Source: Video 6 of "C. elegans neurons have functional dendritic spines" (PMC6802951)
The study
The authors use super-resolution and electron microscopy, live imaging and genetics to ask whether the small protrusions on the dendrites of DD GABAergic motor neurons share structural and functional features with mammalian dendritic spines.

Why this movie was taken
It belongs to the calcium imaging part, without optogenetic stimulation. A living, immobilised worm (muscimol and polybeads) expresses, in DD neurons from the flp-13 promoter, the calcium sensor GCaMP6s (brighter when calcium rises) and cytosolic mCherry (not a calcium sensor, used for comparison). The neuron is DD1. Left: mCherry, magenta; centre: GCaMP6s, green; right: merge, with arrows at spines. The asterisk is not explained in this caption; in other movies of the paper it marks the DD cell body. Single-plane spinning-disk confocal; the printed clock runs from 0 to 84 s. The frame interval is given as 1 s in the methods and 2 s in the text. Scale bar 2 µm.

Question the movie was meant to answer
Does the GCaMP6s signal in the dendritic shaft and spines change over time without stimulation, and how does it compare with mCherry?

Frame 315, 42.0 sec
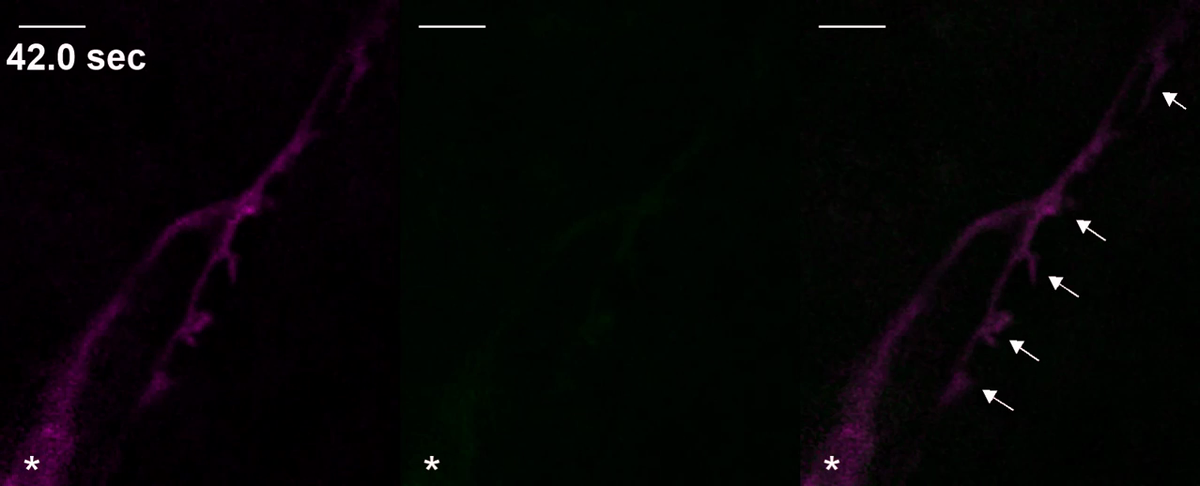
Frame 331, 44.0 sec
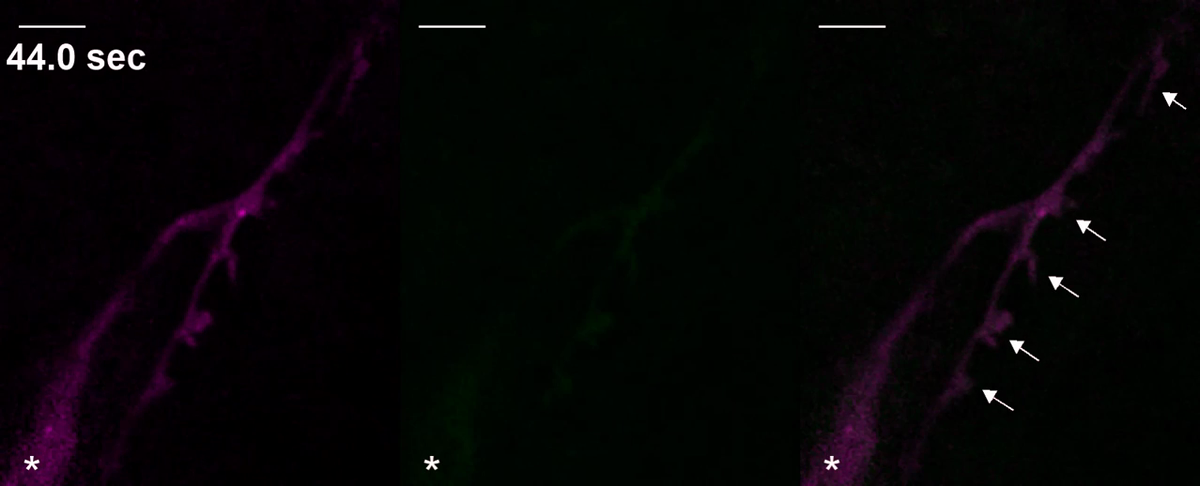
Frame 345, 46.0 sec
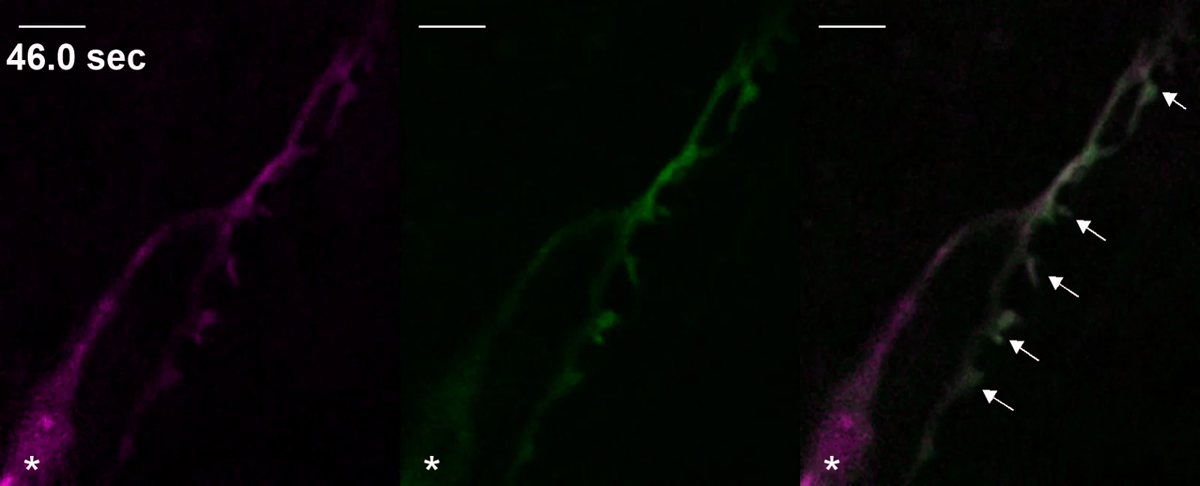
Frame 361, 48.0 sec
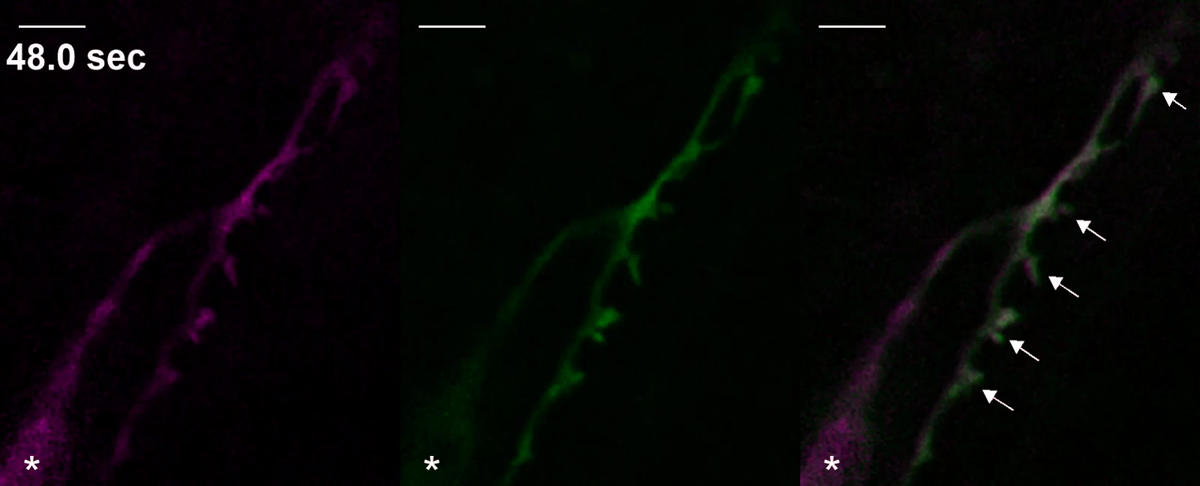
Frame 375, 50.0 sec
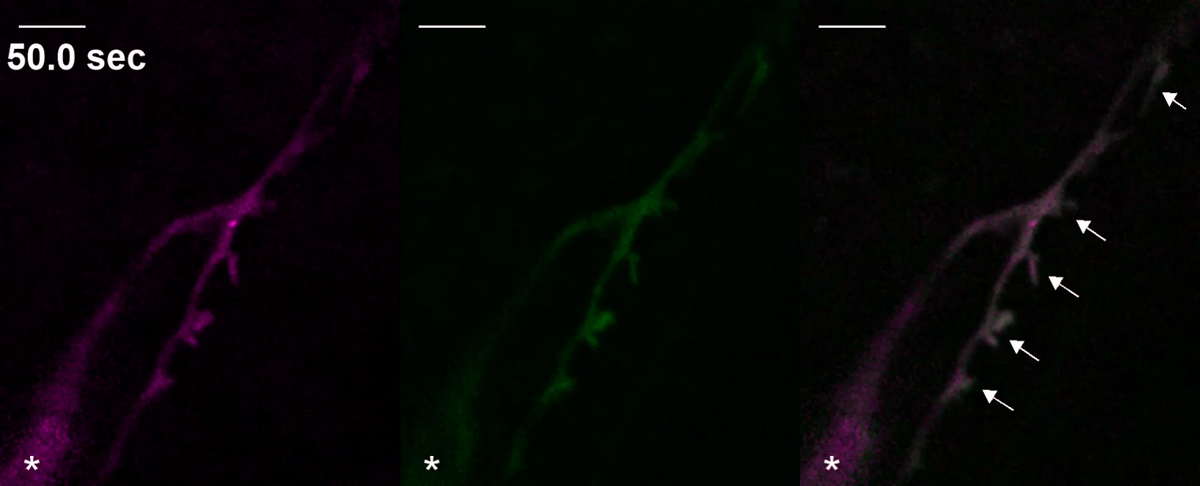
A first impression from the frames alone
Both spontaneous dendritic calcium rises coincide with dendrite shortening; the larger goes with the stronger contraction, which relaxes before calcium clears. Seen: GCaMP6s rises twice without stimulation. The dendrite shortens about 2-3% in the first event and 9-10% in the second, and is near resting length again while calcium is still elevated. In the second event a faint GCaMP6s rise at 44 s precedes the abrupt shortening at 46 s. Established: cholinergic motor neurons excite both muscle and GABAergic motor neurons. Inference: one bout of cholinergic drive probably reaches both, and the early glow argues against movement triggering the calcium. Contraction in a muscimol-treated worm is notable. With two events, the scaling is only suggestive, and tilt out of plane could mimic shortening.

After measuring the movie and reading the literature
Worm body twitches accompany nerve-cell calcium bursts
In one drugged, supposedly still worm, both of the two large calcium surges in an inhibitory motor neuron came with a brief squeeze of its dendrite (about 3% and 9-10% shortening), which ended while the calcium signal was still above half its peak.

The cause could not be tested: muscle and cholinergic neurons were not imaged, there is no z-stack or faster series, and no second unglued movie is available. What follows rests on two events in one worm.

DD motor neurons are inhibitory cells that receive acetylcholine in the ventral nerve cord and relax muscle on the opposite side. The first reader noticed that the DD1 dendrite shortens during its spontaneous calcium rises.

The shortening is real. The movie contains 43 images taken 2 s apart. Landmarks in mCherry show shortening of 2-3% at 10-14 s and 9-10% at 46-48 s, against a quiet SD of 0.4%. The other 38 frames stay within about 1%. Both large calcium events (2 of 2) coincide with it. In 4 of 5 shortened frames the gap between soma process and dendrite also widens, as in contracting tissue; at 10 s it does not. For the second event, tilt alone would need almost 5 um of depth, in one confocal plane. The first is too small to exclude tilt so firmly.

Several measurements limit the claim. Lower-limb mCherry rises in event 1 and falls in event 2, so focus shifts in both. The second calcium event is larger as a ratio (0.92 against 0.65), but averaged raw GCaMP is nearly equal, and two events cannot establish scaling. The glow at 44 s precedes shortening, but a similar rise at 62-64 s precedes none, and event 1 begins in the same frame for both signals. Order is unresolved. Calcium signal outlasting contraction is expected from a slow sensor.

The best account is a common drive: cholinergic neurons contact muscle and D neurons together and can produce 2-3 s muscle bursts, and their stimulation raises calcium in both partners. The authors suggest shared cholinergic control; I found no mention of contraction in the passages read. Movement feedback or an anterior defecation-programme contraction remain possible. In 8 glued fields of Videos 7-9 no comparable transient shortening occurred, and in one the dendrite lengthened as GCaMP rose; glue makes this an unfair test. In Fig 4A, 3 of 4 bright panels look slightly shorter by eye, one does not.

This is probably a visible instance of known wiring. Muscimol did not abolish movement in this worm, so its 'spontaneous' DD calcium accompanied motor events. Whether the loss of transients in unc-68 mutants partly involves muscle is an open question, since that mutation is not confined to DD. The decisive test is to image DD and muscle together with muscle receptors removed.

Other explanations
1) A whole-anterior contraction, e.g. the anterior step of the defecation programme, when dorsal and ventral anterior muscles contract together (period 50-60 s). Here the two events are about 34-36 s apart and none follows in 36 s. About 10%; DD1 could also be driven during it.
2) Movement triggers DD calcium. Event 2's faint glow precedes shortening by one frame at most, but that test is weak (62-64 s; event 1 simultaneous). Glued worms show GCaMP rises without shortening, so shortening is not required, though those mostly had stimulation. About 14%.
3) Tilt or focus change as the whole cause. Focus does shift in both events (mCherry). But a 9-10% loss over 11.3 um needs about 25 degrees, or about 4.7 um of depth, yet both ends stay visible in one confocal plane, and tilt alone should not widen the tissue. Sliding of the soma process relative to the dendrite could add to the widening; not separated. About 4%. For the smaller event 1, tilt is harder to exclude (about 15 degrees would do).
4) GCaMP rise as a focus artefact: GCaMP rises about tenfold, mCherry at most about threefold in one ROI, and the ratio rises in all six. About 1%.
5) Chance coincidence of independent events: shortening falls on both calcium peaks and nowhere else in 43 frames. About 4%.
6) Alignment artefact: Methods state alignment through time; a rigid shift cannot shorten one axis and widen the other. About 1%.
The rest is unassigned.

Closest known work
Nearest: PMC5780044 (opened at selected passages): cholinergic motor neurons synapse on muscle and D neurons together; A-neuron activity produces 2-3 s muscle current bursts, and muscle action potentials correlate with contraction. Same proposed driver and similar time scale. Left as new: DD1 dendritic calcium and dendrite shortening seen together in one recording of an intact muscimol-treated worm.
PMC7986531 (opened at selected passages): GABA-neuron and muscle calcium against bend phase in crawling worms. At high frequency DD calcium is low during dorsal bending; at low frequency the rise at ventral bending resembled a GFP control, i.e. probably optical. That is a caution for calcium read during movement without a ratio.
PMC6057746 (opened at selected passages): cholinergic stimulation evokes calcium in GABA neurons and in muscle, recorded separately with the contraction blocker BDM.
PMC4657007 (opened at selected passages): rhythmic body contractions of the defecation programme; a rival.
PMC6062986 (opened at selected passages): mainly RME head neurons; not close.

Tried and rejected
A fixed dendrite mask was replaced by tracked ROIs because the tip moves about 28 px. The junction-to-bend distance (+25% at 46 s) was not interpreted: the match is weaker, and the bend itself moves about 30 px toward the soma, so the soma process may slide relative to the dendrite. The correlation of ratio with shortening (0.88; 0.76 without 46 and 48 s) reflects two events and does not show scaling. Fig 4A distances were read by eye with about 2% error. The 44 s glow as proof of order was rejected (2 s sampling; similar 62-64 s rise without contraction).

